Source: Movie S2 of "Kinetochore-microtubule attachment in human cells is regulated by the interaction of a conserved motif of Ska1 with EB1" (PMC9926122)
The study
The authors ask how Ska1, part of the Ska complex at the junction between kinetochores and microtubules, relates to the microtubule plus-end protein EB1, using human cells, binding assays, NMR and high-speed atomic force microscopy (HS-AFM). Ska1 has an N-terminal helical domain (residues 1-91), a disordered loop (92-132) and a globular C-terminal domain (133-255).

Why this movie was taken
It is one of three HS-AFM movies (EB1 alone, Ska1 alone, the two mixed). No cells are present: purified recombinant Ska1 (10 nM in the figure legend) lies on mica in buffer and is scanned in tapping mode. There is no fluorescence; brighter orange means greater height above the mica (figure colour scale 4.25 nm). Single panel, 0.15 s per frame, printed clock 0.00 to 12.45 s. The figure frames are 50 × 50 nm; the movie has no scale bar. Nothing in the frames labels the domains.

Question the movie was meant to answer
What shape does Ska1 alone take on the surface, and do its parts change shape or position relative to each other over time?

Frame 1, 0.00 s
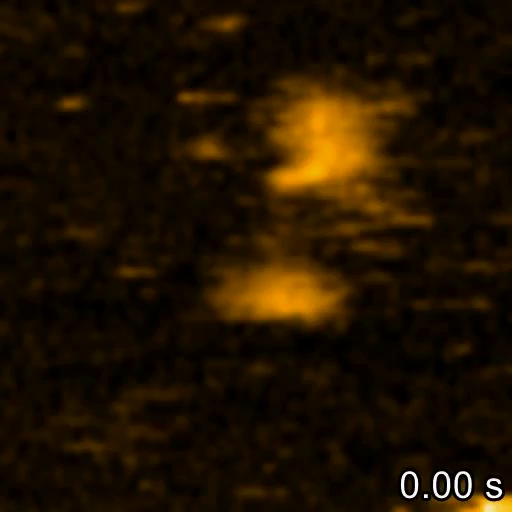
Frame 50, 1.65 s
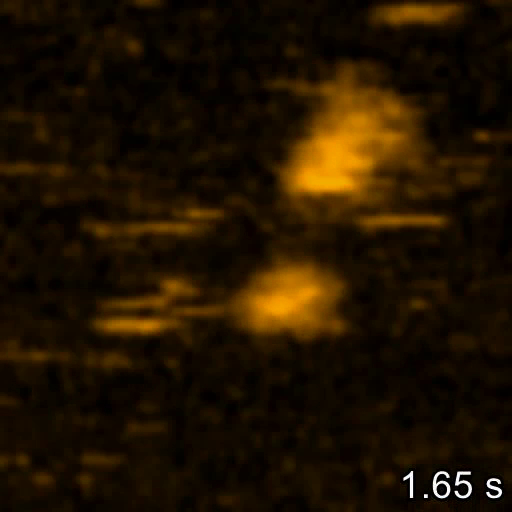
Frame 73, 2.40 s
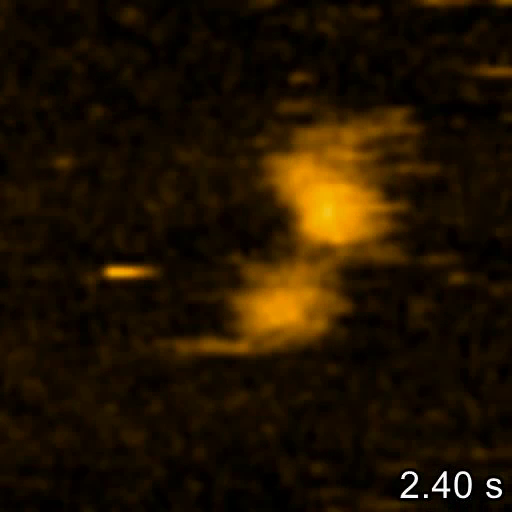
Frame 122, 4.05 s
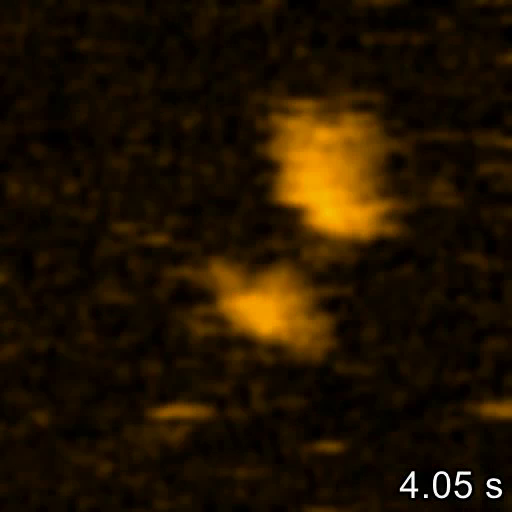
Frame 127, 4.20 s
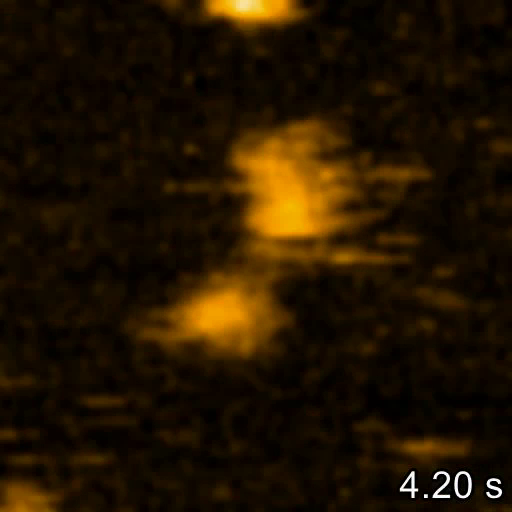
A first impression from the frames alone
One Ska1 body anchors while its partner swings, retreats and returns like a load on a slack tether. Seen: through 12.45 s one body hardly moves, while the other covers several nm per scan. It stretches away at 4.65 s, swings beside its partner at 10.20 s, is back above it by 10.95 s, and stretches reversibly at 11.40 and 12.30 s without being lost. Known: a 41-residue disordered chain can span gaps of this size, and the C-terminal domain binds microtubules through a basic surface. Inference: the two folded ends differ strongly in affinity for a negative surface, and mica may mimic the charge of a microtubule wall. Ska1 alone could then hold with one end while the other searches a radius set by the loop. The domain identities are not shown, and the larger footprint of the mobile body sits awkwardly with the anchor being the winged helix.

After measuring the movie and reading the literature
One Ska1 end sticks, the other roams
In the one Ska1 particle filmed, one folded end stays almost still on mica while the larger end moves about 2 nm between scans but stays within reach of a thin link, as other two-lobed proteins with floppy linkers do; why the ends differ, and whether microtubules matter, was not tested.

What is missing comes first. This is one particle in one movie, nothing labels its ends, and no surface or loop variant was imaged. The cause of what follows is untested.

The first reader's description holds. Over 84 scans one body out-steps its partner in 80 of 83 scan pairs, with medians of 2.15 and 0.45 nm. It stretches to 19.6 nm at 4.65 s, sits beside the quiet body for five scans from 10.20 s, is above it again at 10.95 s, and stretches to 18.4 and 17.7 nm at 11.40 and 12.30 s. The quiet body is not fixed: it spans 7.8 nm overall, and both shift together by about 4 nm at 4.20 s.

A link is well supported. Faint height fills the middle of the gap in 45 of 50 scans compared with points equally far from the quiet body, and in 30 of 32 scans with wide gaps. Separation is more bounded than a random walk of the same steps. A published law for disordered chains on mica predicts about 10.7 nm between domain peaks and a limit near 18 nm; I measure a median of 11.8 and a maximum of 17.9 nm.

The picture of a load swinging on a slack tether is less certain. The mobile body stays within 60-120 degrees in 71 of 84 scans, and separation is correlated between scans, unlike a free disordered tail on mica. That suggests the mobile end also touches mica. But the memory falls to 0.29 at one scan once the long stretched bout is removed, and the within-scan edge test is weak.

The step to microtubules is not supported. The authors label the mobile body Ska1 C and the quiet one Ska1 N, and the mobile body is larger and brighter. The basic, tubulin-binding domain would then be the looser end, opposite to simple attraction to a negative surface. A local pinning site, a push from the tip, two neighbouring particles, or an exchange at 10.2 s remain possible.

The paper already reports the stretching, its range and the labels. It does not, in what I read, compare the two ends' mobility in Ska1 alone. The nearest work I opened shows the same kind of behaviour in other proteins. What is left is one further example, real but ordinary. The decisive test is to tag one end and score which end is quiet over many molecules, on mica of both charges and with different loop lengths.

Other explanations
1. Two separate particles side by side: about 12%. For: lone compact bodies at 11.25, 12.30 and 12.45 s (16-25 nm2 at a threshold where the quiet body is 53 and the mobile one 90 nm2); the mobile body's variance is the same in image and anchor frames (26.8 v 26.1 nm2) and slow co-movement is seen in x only, so confinement by mica itself is not excluded. Against: link height in 45 of 50 scans, including 30 of 32 with wide gaps.
2. Exchange of the mobile body at 10.05-10.95 s: about 10% for that episode. For: two single-scan jumps over 10 nm, stray particles, weaker link late (8 of 11). Against: one partner in every scan.
3. Tip pushing adds to the motion: about 20%. For: streaks and split outlines, stronger on the mobile body but at times also on the quiet one; steps grow after 9.4 s. Against: relative steps show no bias along the fast axis (mean -0.11 nm, 37 of 83 positive) and are no larger in x than y.
4. Stage drift: rejected for relative motion; open for the quiet body's creep and the 4.20 s shift.
5. Local mica defect or landing pose pinning one end, rather than a property of Ska1: cannot be separated with one particle.
6. Reversed labels (winged helix is the quiet end): about 20%. Against: the quiet body is smaller and dimmer.

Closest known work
NEAREST: PMC9776203 (opened, passages), an HS-AFM review. Same: dumbbells of two domains on a disordered linker (Hef, FliK, Atg1), and PQBP-1 with a 'nearly stationary' globule and a fast disordered part; it gives the length law used here. Differs: other proteins; PQBP-1's moving part is a tail. Left as new: only that one Ska1 particle shows unequal mobility of its two ends.
PMC9926122 (source, opened): same movie, stretching, labels, distances; no comparison of the two ends' mobility for Ska1 alone.
PMC7731963 (opened, passages): APOBEC3G switches between compact and dumbbell, and one domain can leave DNA while the other holds. Differs: protein, DNA, treated mica, distances of 4.4-5.1 nm.
PMC3923297 (opened, passages): basic Ska1 C-terminal domain, loop needed in mitosis; no single-molecule motion.
PMC4894954 (opened, passages): air-dried AFM of Ska1 on microtubules.
PMC13144512 (opened, passages): a dimerised Ska1 linker plus microtubule-binding domain suffices for envelopes on microtubules; no domain mobility.
PMC12822813 (search abstract only): Ska-Ndc80 cryo-EM; the tether described is in SKA3.

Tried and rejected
Field drift as the cause of relative motion: rejected. Link as overlap of two blurred bodies: rejected by same-distance controls, first in 30 selected scans, then in all 50 scans with a clear gap and no search for a minimum. Fast-axis dragging as the main cause: not supported by step direction. Slack free swinging: questioned, but the memory shrinks on detrending and the long stretched run depends on threshold. Within-scan jitter as proof of unequal mobility: weak, 51 of 84 by the edge test. Co-movement as proof of a tether: inconclusive. Absolute heights from colour: not usable; only brightness order was used. Top-edge particle as drift marker: clipped and inconsistent. The nine literature searches found no report of Ska1 single-molecule domain mobility other than the source.

